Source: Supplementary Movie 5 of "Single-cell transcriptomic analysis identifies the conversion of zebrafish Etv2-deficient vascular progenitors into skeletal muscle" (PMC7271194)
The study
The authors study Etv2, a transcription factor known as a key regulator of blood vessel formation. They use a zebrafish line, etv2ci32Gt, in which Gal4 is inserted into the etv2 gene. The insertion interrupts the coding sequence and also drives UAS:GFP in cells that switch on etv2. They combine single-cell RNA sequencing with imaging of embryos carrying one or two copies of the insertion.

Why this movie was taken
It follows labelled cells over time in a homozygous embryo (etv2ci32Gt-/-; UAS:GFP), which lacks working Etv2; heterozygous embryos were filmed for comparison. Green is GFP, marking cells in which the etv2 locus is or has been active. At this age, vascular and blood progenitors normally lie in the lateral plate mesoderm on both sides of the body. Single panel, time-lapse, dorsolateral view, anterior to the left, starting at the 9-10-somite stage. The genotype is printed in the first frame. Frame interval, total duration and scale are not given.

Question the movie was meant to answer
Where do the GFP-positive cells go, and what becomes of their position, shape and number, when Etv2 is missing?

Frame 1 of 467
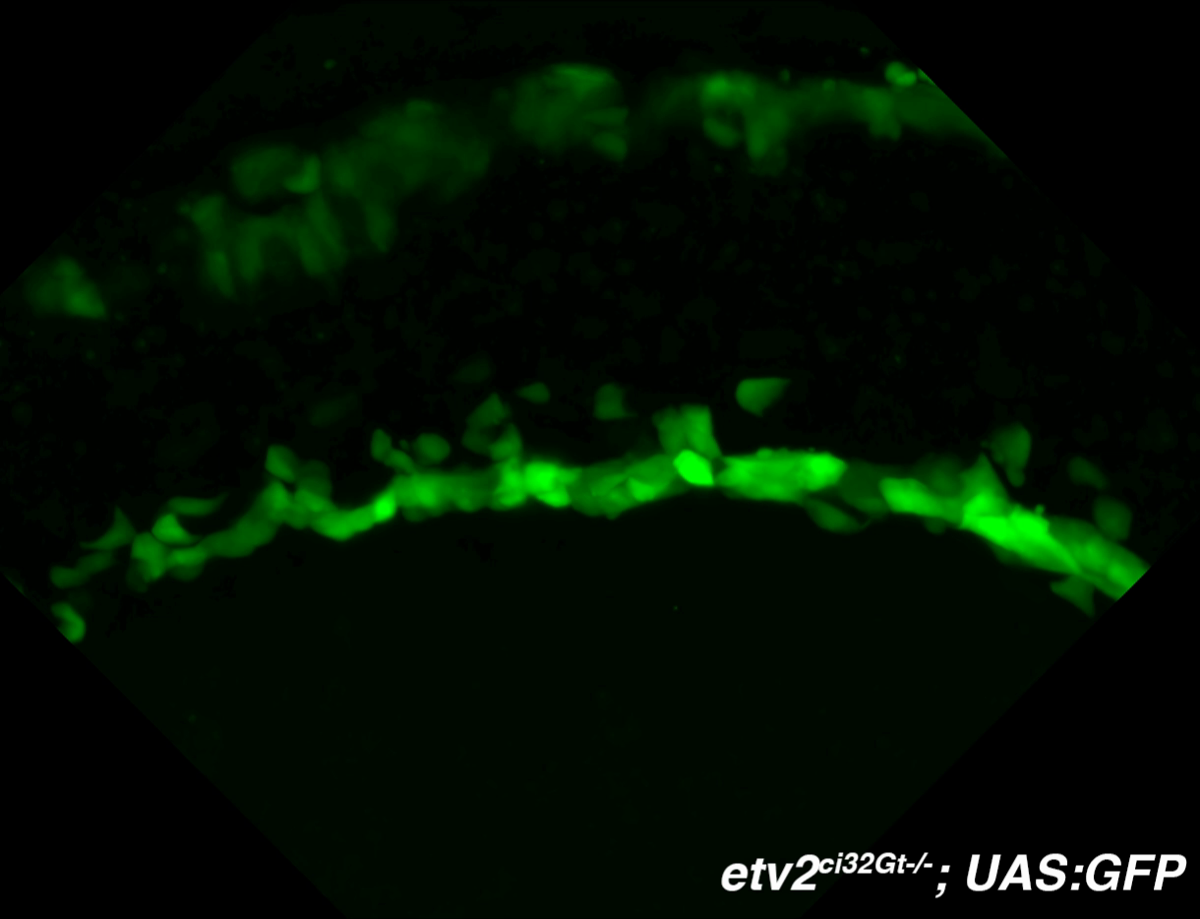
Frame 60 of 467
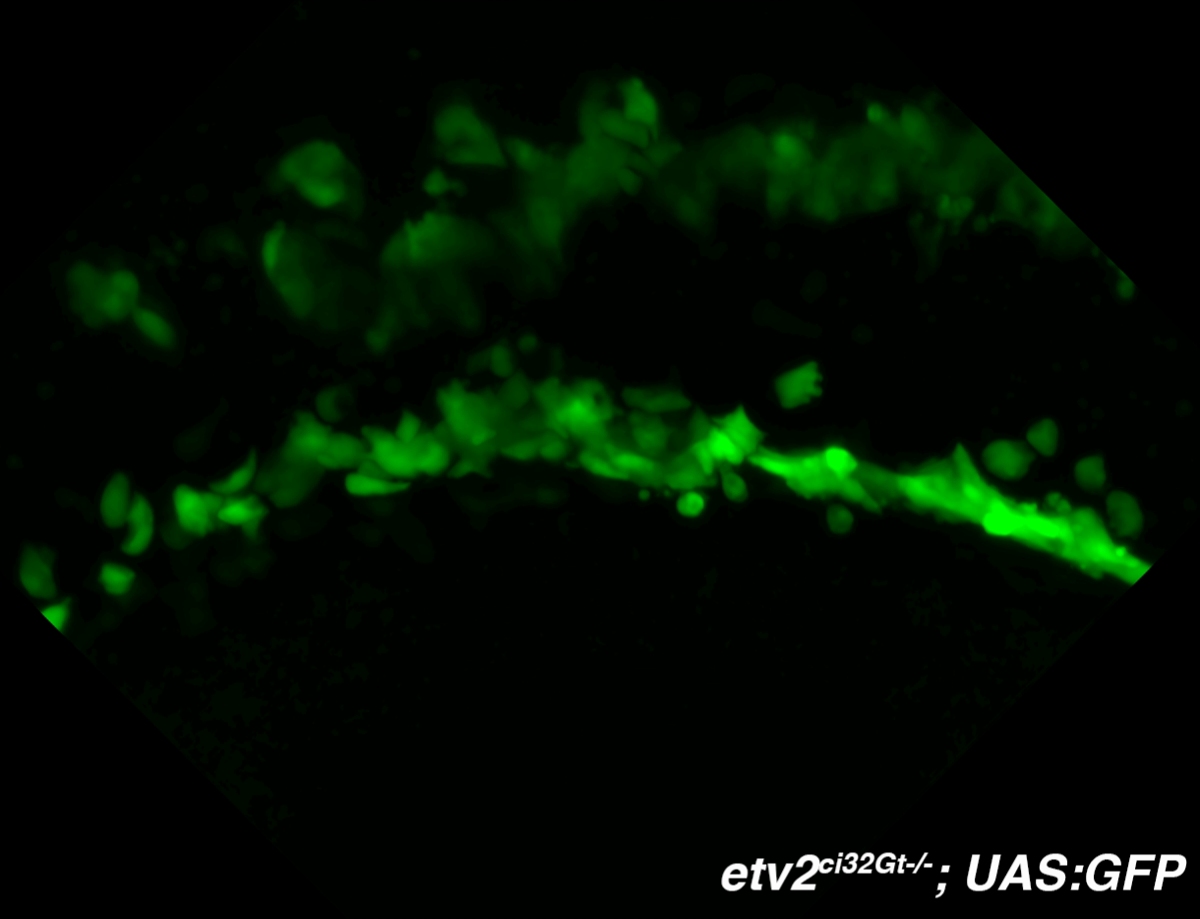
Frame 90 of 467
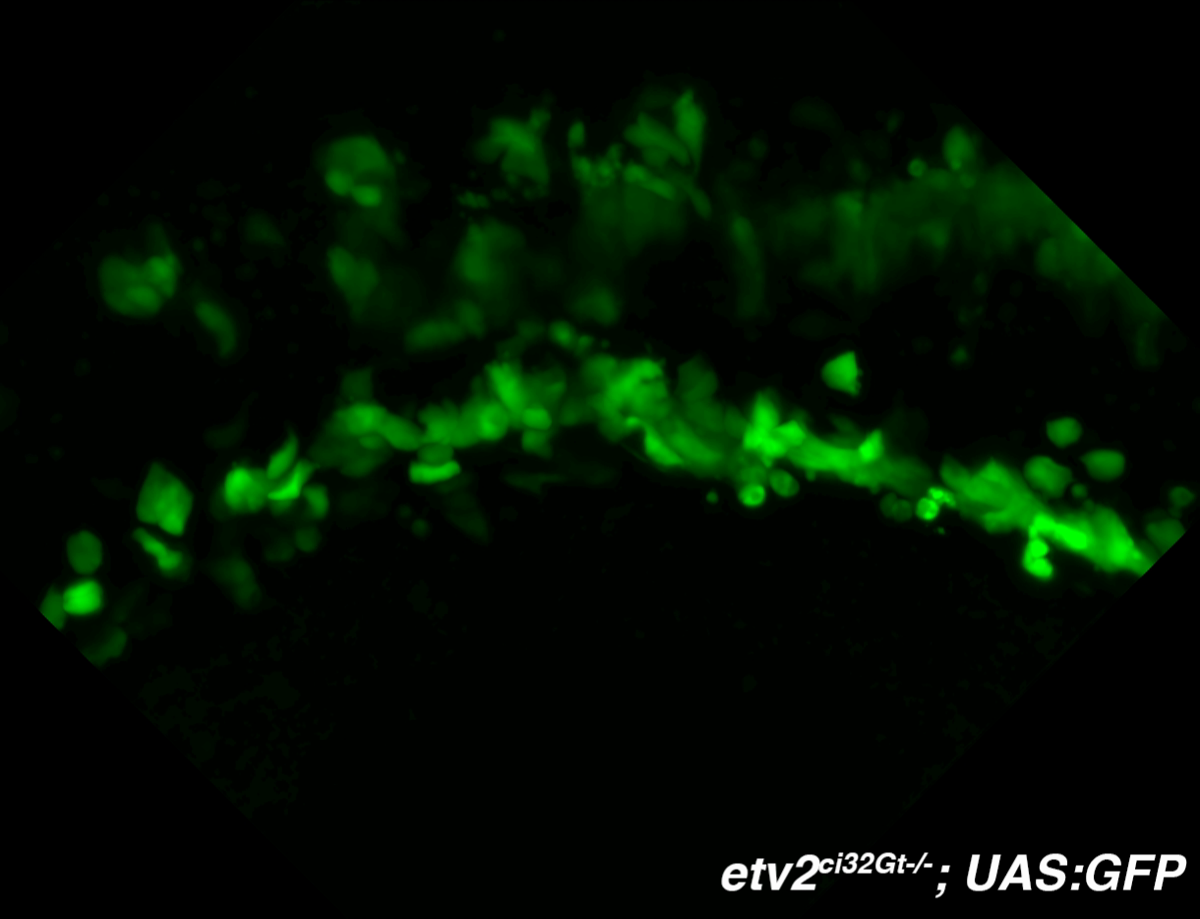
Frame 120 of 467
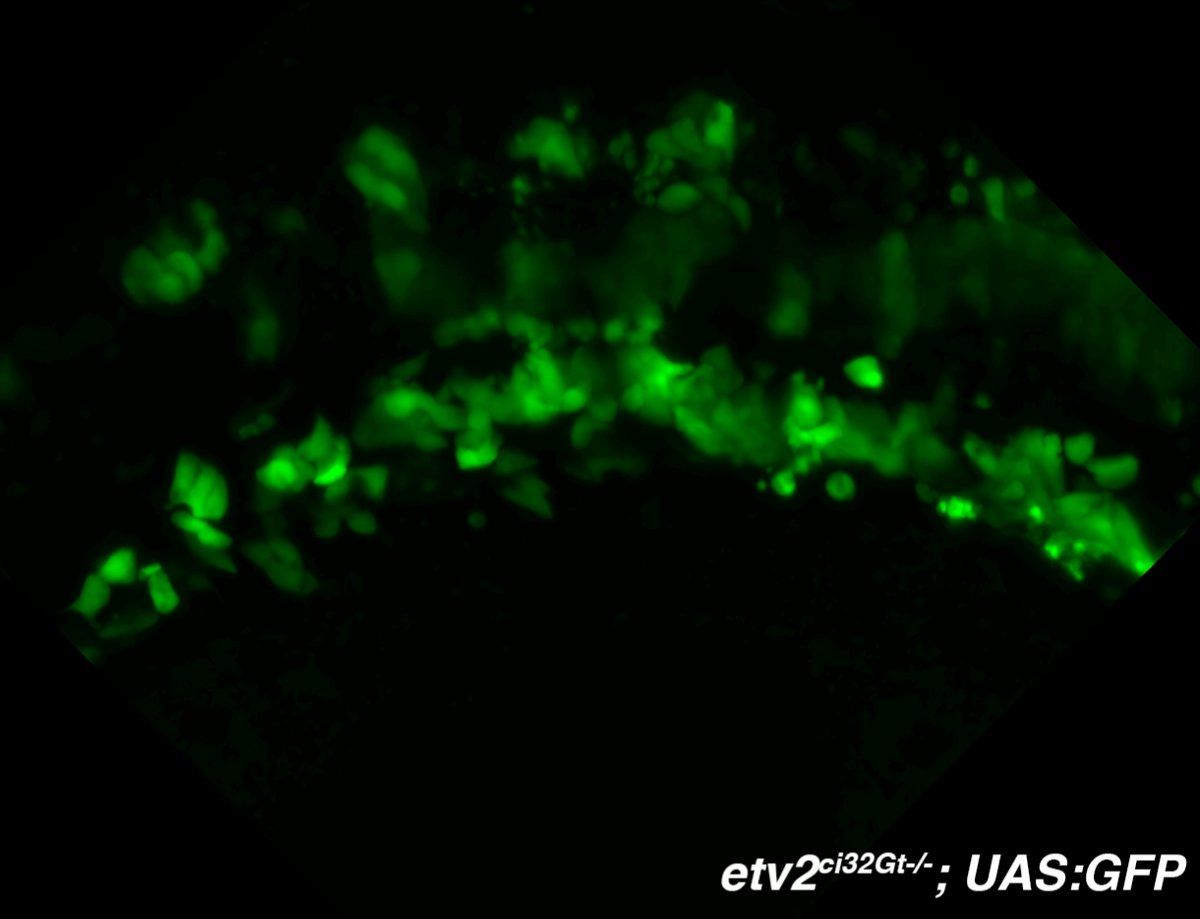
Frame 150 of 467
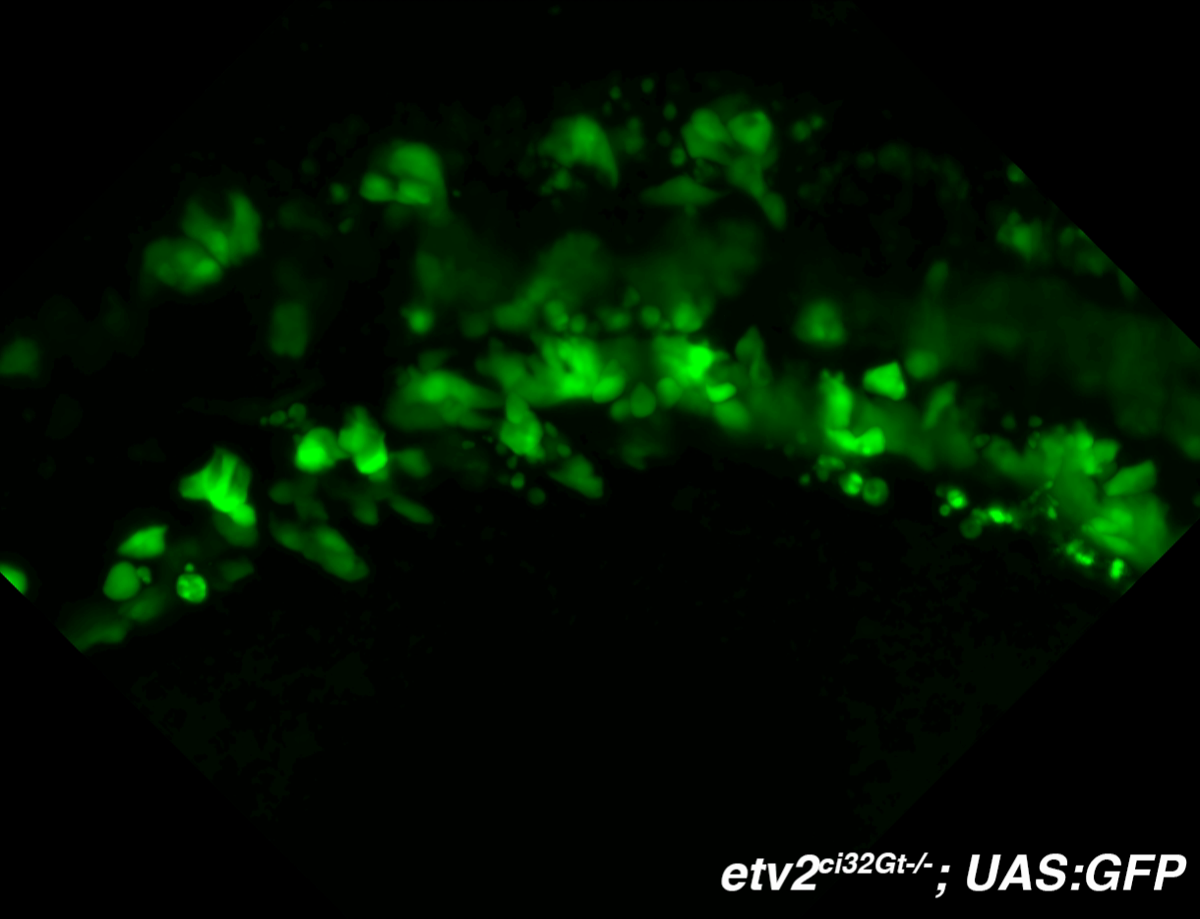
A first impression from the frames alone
Far-side population looks periodic before any fibre forms: spaced clumps and spaced columns moving inward. Seen: the sharper lateral clumps are already roughly evenly spaced at frames 40-60. By frames 79-105 the diffuse sheet resolves into several columns that reach toward the midline, with darker gaps between them at a broadly similar spacing. Inference: somites may impose a segmental pattern, either by channelling medial movement or because the clumps are already inside somites. The second reading would mean some later fibres come from paraxial cells that activated etv2, not from converted lateral plate cells. This bears directly on how the fibres are interpreted.

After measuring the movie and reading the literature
Inward columns spaced about one body segment apart
In one zebrafish embryo lacking Etv2, labelled would-be vessel cells on the far side stream inward in six or seven columns about 60 micrometres apart, close to the length of a body segment, which fits the known route between segments and does not tell us whether the cells came from muscle-forming tissue.

First, what could not be shown. No movie carries a somite or membrane marker and only projections are available, so whether columns lie at segment boundaries, or clumps inside segments, is untested. Whole-row periodicity did not repeat in the heterozygote.

What is seen. On the far side of this Etv2-deficient embryo a strip with brighter lateral clumps gives rise, from about frame 51, to a deeper, dimmer sheet that breaks into columns reaching toward the midline. Each image is held for about ten frames. At five of five time points in frames 51-100 there are six or seven columns about 145 pixels apart, with a coefficient of variation of 0.10-0.13. Across 100 settings of band, threshold and time, 61 were at or below 0.13 and 80 at or below 0.20; bands nearer the midline did worse. Correlation at both one and two spacings was 0.42-0.63, beyond nearly all random placements, while the near strip through the same analysis was not periodic. The band was chosen after viewing and the time points are not independent. Columns are irregular before and after this window.

The clumps are weaker. They are even only if a faint one is counted; otherwise their variation, 0.26-0.27, is compatible with chance.

The column pitch, about 59 micrometres, is near the 57 of myod-marked somites in Figure 5 (by eye). Angioblasts are known to migrate between somites, and the source paper says so, adding that some enter somites. Supplementary Figure 13h-i shows these columns unremarked. Segmental guidance is therefore the likely, inferred cause.

Against wider claims: Movie 2 shows inward columns by eye, with three even gaps, but its whole row varies by 0.22-0.81 and its correlation lies below the chance threshold. Movie 3 is irregular. I therefore withdraw the claim that the spacing is shared by heterozygotes.

The reader's stronger idea, that some fibres come from paraxial cells, is not supported and not excluded. Three of five clump peaks run from frame 1 to fibre positions, but these are intensity peaks, not cells, and either origin could give segment-spaced fibres. Column phase drifts from 0.35 to 0.72 of the clump interval, so it cannot settle position. One or two etv2-positive cells per somite have been reported; the paper's one followed cell came from lateral plate.

Deciding test: a somite or membrane marker with optical sections of mutants at 8-12 somites, or photoconversion of either tissue before migration. What remains new is a measurement in one embryo.

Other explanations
1. Clumps are paraxial cells that themselves switched on etv2 and supply the fibres: about 10% as main source, possible as a minority. For: 1-2 etv2+ cells per somite, pax3a+ and myoD-negative, near 12 somites (PMC10495111). Against: at frame 1 clumps are not a separate row from the far strip; the authors follow 1 cell from lateral plate into a somite (Fig. 4m; a different embryo). Projection cannot exclude it. Untested here.
2. Chance evenness: about 5% for columns in this embryo, but about 40% for clumps alone. Failure in Movie 2 raises the risk that this embryo is unusually tidy.
3. Spacing set by something other than somites: about 10%; pitch match argues against it, but the ruler comes from other embryos and by-eye bars.
4. Artefact: about 2%. Columns move with the tissue, the brightness step lies after tp23, outside the window, and the near strip put through the same pipeline is not periodic.

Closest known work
Nearest: PMC7271194 (opened, passages and figures): the same embryo; between-somite migration and somite entry already stated. Left as new: only the measured column pitch in this one mutant embryo.
PMC4468421 (opened, passages): angioblasts migrate between somites to the midline; same behaviour, not an etv2 mutant.
PMC8863375 (opened, passages): angioblast migration depends on somite morphogenesis; no column spacing in etv2 mutants in passages read.
PMC10495111 (opened, passages): 1-2 etv2+ cells per somite; bears on the paraxial rival.
PMC3708712 (search abstract only): Etv2 turns fast muscle into endothelium, the reverse change.
Kohli et al. 2013 Dev Cell: cited by authors, not opened.

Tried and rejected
Movie 2 as a replicate: rejected after whole-row test; my earlier quotation of its 129-131 px gaps was only a run of 3. Column phase to place columns at boundaries: unstable. Clumps as strictly periodic: needs a faint clump to be counted. Movie 3 near-side spacing: irregular. Final fibre length as somite ruler: fibres overlap. First peak tracker: faulty.

